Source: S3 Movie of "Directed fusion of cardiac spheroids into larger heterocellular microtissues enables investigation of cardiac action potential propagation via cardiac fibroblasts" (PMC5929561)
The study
The authors grow scaffold-free spheroids from neonatal rat ventricular heart muscle cells (cardiac myocytes, CM) and cardiac fibroblasts (CF), use them as building blocks for larger tissues, and study how the spheroids behave when placed together and how electrical activity travels in the resulting tissues.

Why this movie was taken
It documents the assembly step for elongated tissues. After 3 days as separate spheroids, four were placed in a row in a non-adhesive, trough-shaped agarose recess. Left to right: CM expressing GFP (green), unlabelled CM (dark), CF expressing RFP (red), unlabelled CM (dark). The labels come from adenoviruses and mark cell origin, not activity. All CM spheroids also contain 5% unlabelled CF. Single panel, phase contrast merged with fluorescence. The caption states one image per hour over 19 h after assembly, but the file has 49 frames, so the time per frame is uncertain; no clock is visible in the first or last frame. Scale bar 200 µm.

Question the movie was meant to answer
What happens over time to the shape, position and contacts of the four spheroids, and to the distribution of the labelled cells?

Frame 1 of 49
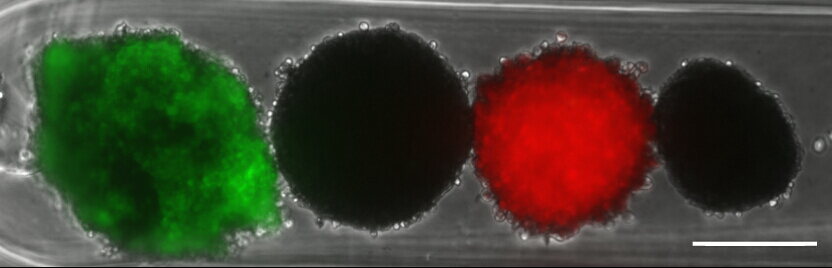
Four heart-cell microtissues have just been brought into contact, each held together by its own cell-cell adhesions. In cardiac tissue generally, myocytes bind through N-cadherin junctions and couple electrically through connexin-43 gap junctions, while fibroblasts pull with actomyosin and deposit matrix. Because the agarose offers no adhesion, cells can hold only each other, so cortical tension and cohesion should round each spheroid and then draw touching neighbours together, much as liquid drops coalesce. The experiment asks whether these spheroids fuse, how far the row shortens, and whether GFP myocytes and RFP fibroblasts stay in place or mix; the heritage labels say nothing about beating or conduction.

At present the spheroids are still separate units. They meet at narrow contacts with deep clefts between them, and each label stays within its own spheroid. The unlabelled myocyte spheroid between the GFP and RFP ones is nearly round, about 320 µm across, and dense enough to block transmitted light. The GFP myocyte spheroid is larger, angular and unevenly labelled, probably from incomplete compaction or patchy viral transduction. The fibroblast spheroid, about 290 µm, has a ragged rim where loosely attached round cells, perhaps dying or shed, cling. Its dimmer edge may partly reflect thinner tissue there rather than fewer labelled cells.

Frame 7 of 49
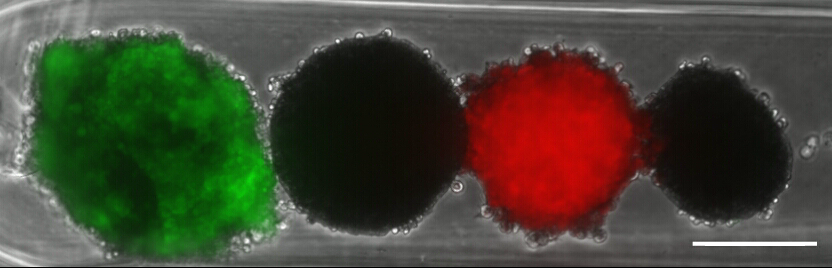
The fibroblast spheroid is fusing first, and on both sides, while the contact between the two myocyte spheroids has barely changed. RFP fibroblasts bulge toward the small end myocyte spheroid early in the interval and then form a short neck, with some RFP overlapping that spheroid's edge. On the other side, the fibroblasts' contact with the large unlabelled myocyte spheroid broadens, and its flanking clefts begin to fill. The fibroblast and end spheroids have also shifted slightly toward the rest of the row, so it is just starting to shorten.

Fibroblasts probably spread along the neighbouring surfaces, using new cadherin and matrix adhesions, and then pull through actomyosin. The frames cannot separate this from passive, tension-driven coalescence, nor show whether cells have entered the myocyte tissue. The GFP myocyte spheroid stays angular with its label in place, suggesting slower surface remodelling. Bulk mixing is not evident.

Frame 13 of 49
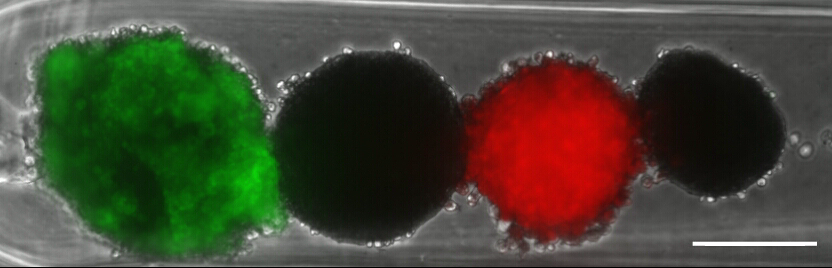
The fibroblast-myocyte junction at the end of the row is drawing tight, and it pivots as it does so. The end myocyte spheroid slides sideways by roughly 30 µm, mostly before frame 10, and then nearly stops. Meanwhile the fibroblast and large myocyte spheroids drift the opposite way, so the row kinks. RFP cells that bridged the gap now lie in a shorter junction, with some left in the cleft on the side the spheroid moved away from.

Probably fibroblasts pulled harder on one side of this narrow joint, which can still act as a hinge. A passive roll or a slight push in the trough is also possible. The RFP cells around the neck look less distinct than before, but by frames 12-13 one separate RFP cell lies over the end spheroid, a little inside the rim. It may be a fibroblast starting out across the myocyte surface, or one carried there as the spheroid turned; its depth is unknown, so it does not show invasion.

The GFP spheroid has edged inward and presses more broadly on its myocyte neighbour, so that contact is now advancing too. The row is about 20 µm shorter, and most of each label stays in its own spheroid.

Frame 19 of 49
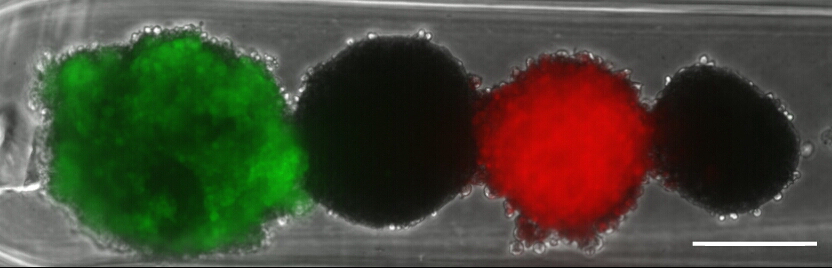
The joints of the row still bend: cohesion holds the four spheroids together, but they are not yet a stiff rod. The large unlabelled myocyte spheroid first drifts slightly further in its earlier sideways direction, then reverses and moves back by about 30 µm over frames 17-19. The end myocyte spheroid swings the opposite way by a similar distance, mostly between frames 18 and 19, almost undoing its earlier pivot and closing the cleft that had held loose fibroblasts. The trough stays still, so the tissues themselves moved. This reversal weakens my idea of steady one-sided fibroblast traction; stress releasing between unequal contacts fits as well.

The RFP cell on the end spheroid travels about 50 µm across its face between frames 14 and 16. The lopsided outline of that spheroid keeps its orientation meanwhile, so crawling is more likely than rolling, though a roll about another axis is not excluded.

The GFP myocyte tissue advances its leading face by about 40 µm against its neighbour and starts to turn its long axis toward the row. It partly displaces the other spheroids along the trough, so the row does not shorten further. On the fibroblasts' free side, RFP cells form a ragged lobe, but no bulk mixing is visible.

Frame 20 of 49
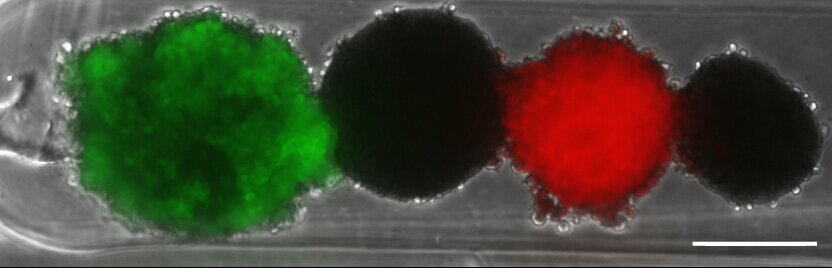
The row bends further, although much of the apparent travel in this single interval is the dish or stage. The trough itself shifts by about 25 µm along and 30 µm across the view, less than the large myocyte and fibroblast spheroids do. Judged against the trough, the whole row slides on by roughly 10-15 µm, the large myocyte spheroid moves about 15 µm closer to one wall, and the end myocyte spheroid moves about 10 µm the other way, toward the side with the ragged fibroblast lobe. These movements continue the reversal that began around frame 17, so tension or relaxation within the joints explains them better than the dish shift alone, though a jolt could have added to them.

The fibroblast neck holds, so this adhesive joint is cohesive but still pliable. The row does not shorten measurably. Most RFP and GFP cells keep their territories, fibroblasts still cling around the clefts, and the separate RFP cell remains over the end spheroid.

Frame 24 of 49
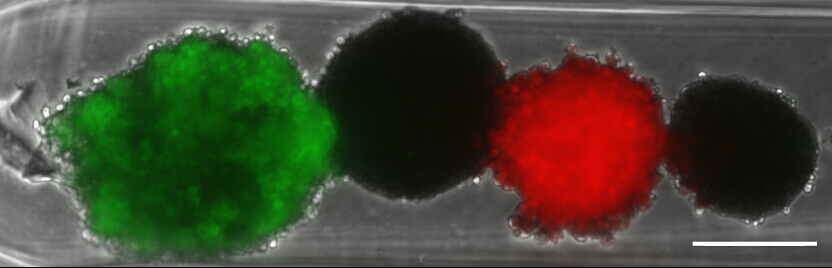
The large unlabelled myocyte spheroid slides toward one trough wall by about 30 µm relative to its neighbours, and its contacts turn those neighbours with it. The faces touching it follow its movement, so the GFP myocyte tissue and the fibroblast spheroid rotate in opposite senses. The long axis of the GFP tissue turns by about 20°, and its outer corner becomes a tip along the row, while the ragged RFP lobe swings toward the large spheroid. Such coupled turning suggests that both contacts now transmit force.

The offset builds over frames 20-23, apart from a shared field shift at frame 23, so a single jolt explains it poorly and forces within the contacts fit better. Unequal fibroblast and myocyte tension across the contacts is my guess at the cause.

The fibroblast neck to the end spheroid narrows as clefts reopen beside it, so that fusion is not progressing steadily. The fibroblasts meanwhile settle about 10 µm closer to the large myocyte spheroid. The row does not shorten; turning the long GFP tissue into line even lengthens it slightly. Most of the label stays regional, although the separate RFP cell now lies well over the face of the end spheroid.

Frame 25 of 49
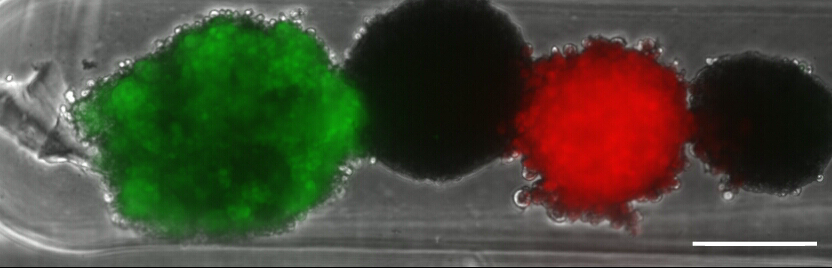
The row slides as a unit along the trough, as it can because nothing sticks to the agarose. The dish or stage also shifts, by about 25 µm along and 30 µm across the view, and this accounts for all the sideways displacement but only part of the travel lengthwise. Judged against the trough, the GFP myocyte tissue moves about 18 µm inward, the large myocyte spheroid about 16 µm and the fibroblast spheroid about 12 µm. This decreasing sequence means the GFP end is pressing slightly into the row as it goes. Contact tension could produce it; fluid movement when the dish shifted is an equally good explanation for the common slide.

The three contacts stay in place, so they are firm enough for the tissues to move together. The fibroblast neck stays narrow, with open clefts beside it, and a small tag of RFP cells stands out from the free rim, probably loosely attached cells. Most RFP and GFP cells remain in their own territories, with a few RFP cells over the end spheroid. That spheroid is now partly out of view, so total row length cannot be measured.

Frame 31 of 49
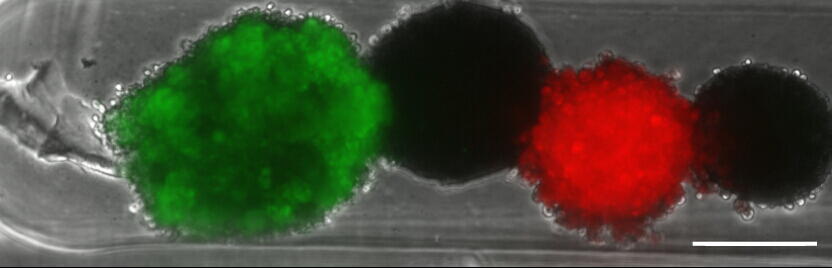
The row is contracting, shortening by roughly 50 µm as it folds into a sharper zigzag. Judged against the trough, which removes a field shift that comes at frame 28 and reverses by frame 31, the GFP myocyte tissue travels about 45 µm inward and the large myocyte spheroid about 30 µm with it, mostly over frames 27-29. The end myocyte spheroid hardly moves along the trough. Caught between them, the fibroblast spheroid is displaced sideways by about 30 µm, more gradually, through frame 30. It also settles about 13 µm closer to the large spheroid, so bending alone does not explain the shortening.

The contacts probably pull the tissues together by adhesion and actomyosin tension, with their joints still pliable enough to buckle. The fibroblast neck to the end spheroid broadens again, with RFP cells in its cleft, so the earlier narrowing was temporary.

The separate RFP cell on the end spheroid's face returns about 50 µm toward the junction between frames 26 and 31, and other RFP cells there shift the same way. This shared movement is more like the surface turning, with attached cells on it, than like independent crawling. RFP and GFP cells otherwise remain in their own regions, and nothing here proves invasion.

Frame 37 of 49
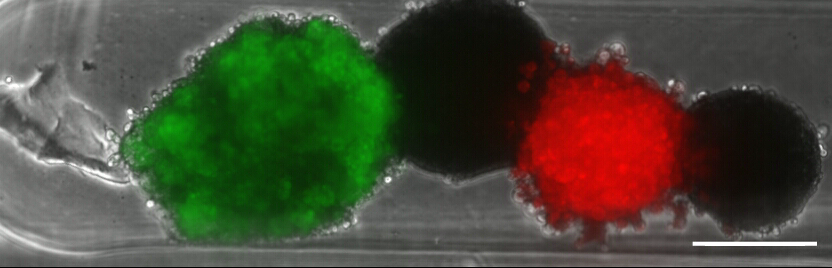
The row is fusing more tightly and loses another 45 µm or so of length, because all three contacts deepen. The GFP myocyte tissue advances about 25 µm by frame 34 and then stops. The fibroblast spheroid settles roughly 15 µm closer to the large unlabelled myocyte spheroid. The end myocyte spheroid moves about 20 µm inward, mostly after frame 35, and so comes fully into view while the trough stays still.

From about frame 33 to 36 the end spheroid also swings sideways by some 35-40 µm, toward the ragged fibroblast lobe. This partly straightens the kink at the fibroblasts. Because the swing is gradual, pulling within the neck fits better than a jolt, although passive relaxation of the joint remains possible.

From frame 34, separate RFP cells appear in the cleft and over the margin of the large spheroid. Two of them draw closer together between frames 36 and 37, and a small GFP-bearing speck on the same face drifts slowly along a different path. If the speck is fixed to the surface, rolling alone does not account for the RFP cells, so fibroblasts are probably spreading there. Their depth is unresolved, and most of the label stays regional.

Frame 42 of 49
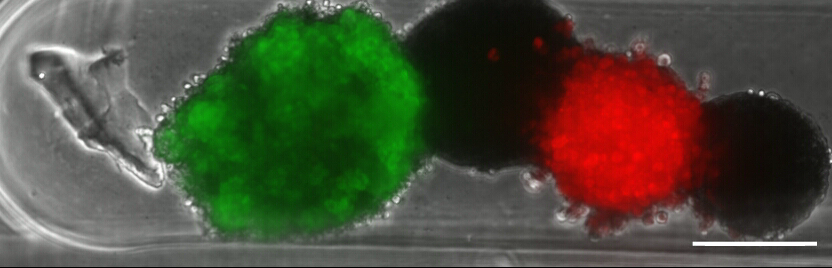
The fibroblast end of the row is now doing the shortening. Judged against a mark on the trough, the end myocyte spheroid moves inward by about 40 µm, mostly between frames 38 and 40, and then slows to almost nothing. The fibroblast spheroid moves roughly half as far, while the GFP tissue stays nearly in place. The row therefore loses about 40 µm, and the neck to the end spheroid thickens as RFP fibroblasts occupy its clefts. Such travel fits a contact that is widening under fibroblast traction and tissue tension, though their shares cannot be separated.

Separate RFP cells move from the rim of the large myocyte spheroid onto its face. The leading one advances about 50 µm relative to the spheroid between frames 38 and 39, before slowing sharply, while a second cell behind it advances only about 15-20 µm and RFP cells at the other side of the junction keep their place. The gap between the two cells widens, even allowing for the curved surface. Unequal steps like these fit cells crawling individually better than a spheroid rolling with its cells attached, although some rolling could add to them. Debris touching the GFP tip turns at the same time, so a disturbance is also possible. Most RFP and GFP cells remain regional.

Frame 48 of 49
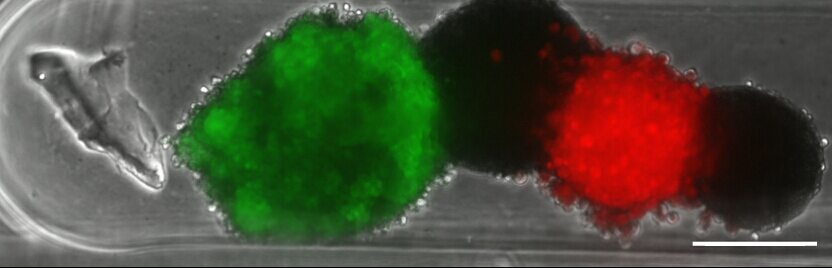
The row is pulling in from both ends, though not simultaneously. Apart from a field shift at frame 43 that reverses by frame 44, the GFP myocyte tissue moves about 30 µm inward, a little over half of it by frame 44 and the rest by frame 47, separating from the debris it had touched. The large unlabelled myocyte spheroid moves with it by about 20 µm and closes on the fibroblast spheroid, which barely moves, so their centres come some 15 µm nearer and that contact keeps deepening. The end myocyte spheroid then moves about 10 µm inward over frames 46-48, and the row loses roughly 45 µm. The two phases suggest that tension is still resolved contact by contact, with fibroblast traction and passive coalescence both plausible.

More separate RFP cells appear over the adjoining margin of the large myocyte spheroid from frame 44. The leading cell stays almost still in the trough while the spheroid moves toward the fibroblasts, so it ends nearly 20 µm further across that tissue. Fibroblasts spreading and the myocyte tissue sliding beneath them would look alike here, and neither shows invasion. The outline at the neck becomes smoother and its protruding tag is no longer distinct. The spheroids remain recognisable, the kink persists, and most RFP and GFP cells keep their territories: they are joining without bulk mixing.

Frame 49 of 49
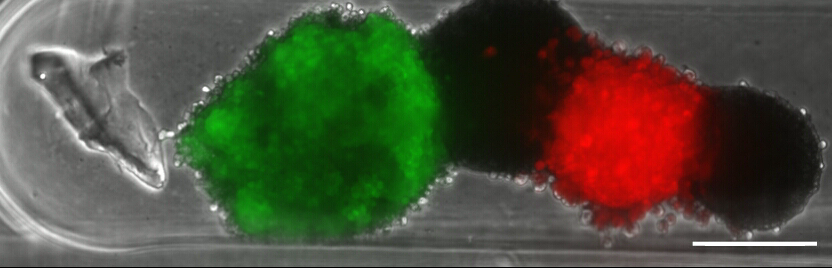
The row is still slowly consolidating, with only small changes over this last interval. The end myocyte spheroid's outer face moves roughly 5 µm inward, close to the limit of a one-frame comparison, while the GFP myocyte tissue and the main fibroblast mass stay nearly in place. The leading RFP cell sits about 10 µm further onto the large myocyte spheroid. Fibroblasts there may be creeping over the surface, but slight rolling of the spheroid would look similar, and their depth remains unresolved.

By the end, the four tissues form one shorter, kinked chain with broad contacts. Fusion is incomplete, since each spheroid keeps a recognisable outline and clefts still mark the junctions. Adhesion and actomyosin tension probably drew them together, with fibroblasts occupying the junction margins. Most RFP and GFP cells stay where they began, so assembly has proceeded without visible bulk mixing; the labels cannot show whether the myocytes are electrically coupled.

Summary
Cardiac spheroids in a non-adhesive trough can hold only one another, so cell adhesion and actomyosin tension probably widen their contacts and draw them together. At frame 1 the four met at narrow contacts. By frame 7 the fibroblasts had begun joining both neighbours, while the contact between the two myocyte spheroids advanced mainly from frames 13 to 19. Up to about frame 24 the row bent without net shortening: its joints pivoted, and the elongated GFP tissue turned its long axis, by about 60° over the movie, into line with the row. The row then went from roughly 1220 to 1020 µm, about 16%. The GFP end pulled in over frames 27-33 and 42-47, the end beside the fibroblasts over frames 35-41 and 46-49. Beneath these steps the fibroblast and large myocyte spheroids closed on each other almost continuously, their centres going from about 304 to 209 µm apart. The tissues also compacted, the large spheroid from about 320 to 295 µm across, so part of the shortening is shrinkage. Field shifts of 25-50 µm come from the stage or dish, but the row also slid within the trough. With the frame interval uncertain, I give no speeds; 49 frames could span 19 h or about 48 h.

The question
The movie answers it partly. Shape, position and contacts are fairly clear: separate spheroids (frame 1) become a shorter, kinked chain with broad contacts (frames 37 and 49), in their original order. Fusion is incomplete, since outlines and clefts remain, and the large myocyte spheroid is partly cropped in later frames. For the labels, most GFP and RFP cells stay in their own tissue, so visible bulk mixing is absent. A few separate RFP cells lie over the end spheroid from about frame 13 and over the large spheroid from frame 34. Without depth, spreading and invasion cannot be separated, and the unlabelled myocytes and 5% fibroblasts cannot be tracked.

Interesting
1. RFP fibroblasts appear on both neighbouring myocyte tissues, whereas GFP myocytes do not visibly spread beyond their boundary; only isolated GFP specks do. On the large spheroid neighbouring RFP cells moved by different amounts (frames 36-39), which favours crawling, while on the end spheroid several drifted back together (frames 26-31), which favours turning. Fibroblasts may be starting to coat the tissue, which could alter its mechanics and conduction. In the companion movie of one myocyte-fibroblast pair, RFP likewise comes to cover more of the shortening pair, from about half to two thirds of its outline. Confocal or light-sheet tracking with labelled myocyte nuclei would separate crawling from rolling.

2. The joints pivot and the row buckles before and during most of its shortening. Contacts may become cohesive before they become stiff, with unequal tension bending the chain. The kink is certain, its cause is not, since disturbance and trough shape could contribute. Rods of gingival and periodontal ligament cells in non-adherent agarose also shorten within 24 h, more slowly with a PI3K inhibitor (PMC6308197). Blebbistatin, replicate rows with fixed stage markers, and different spheroid orders would test the role of tension here.

3. The GFP myocyte tissue stays large and angular beside the rounder unlabelled ones; it turns far more than it rounds. Transduction, size or poor compaction may slow its rounding. The shape is clear, but one example makes any cause a guess. Size-matched transduced and untransduced spheroids, with labels swapped, should be compared for rounding and N-cadherin.

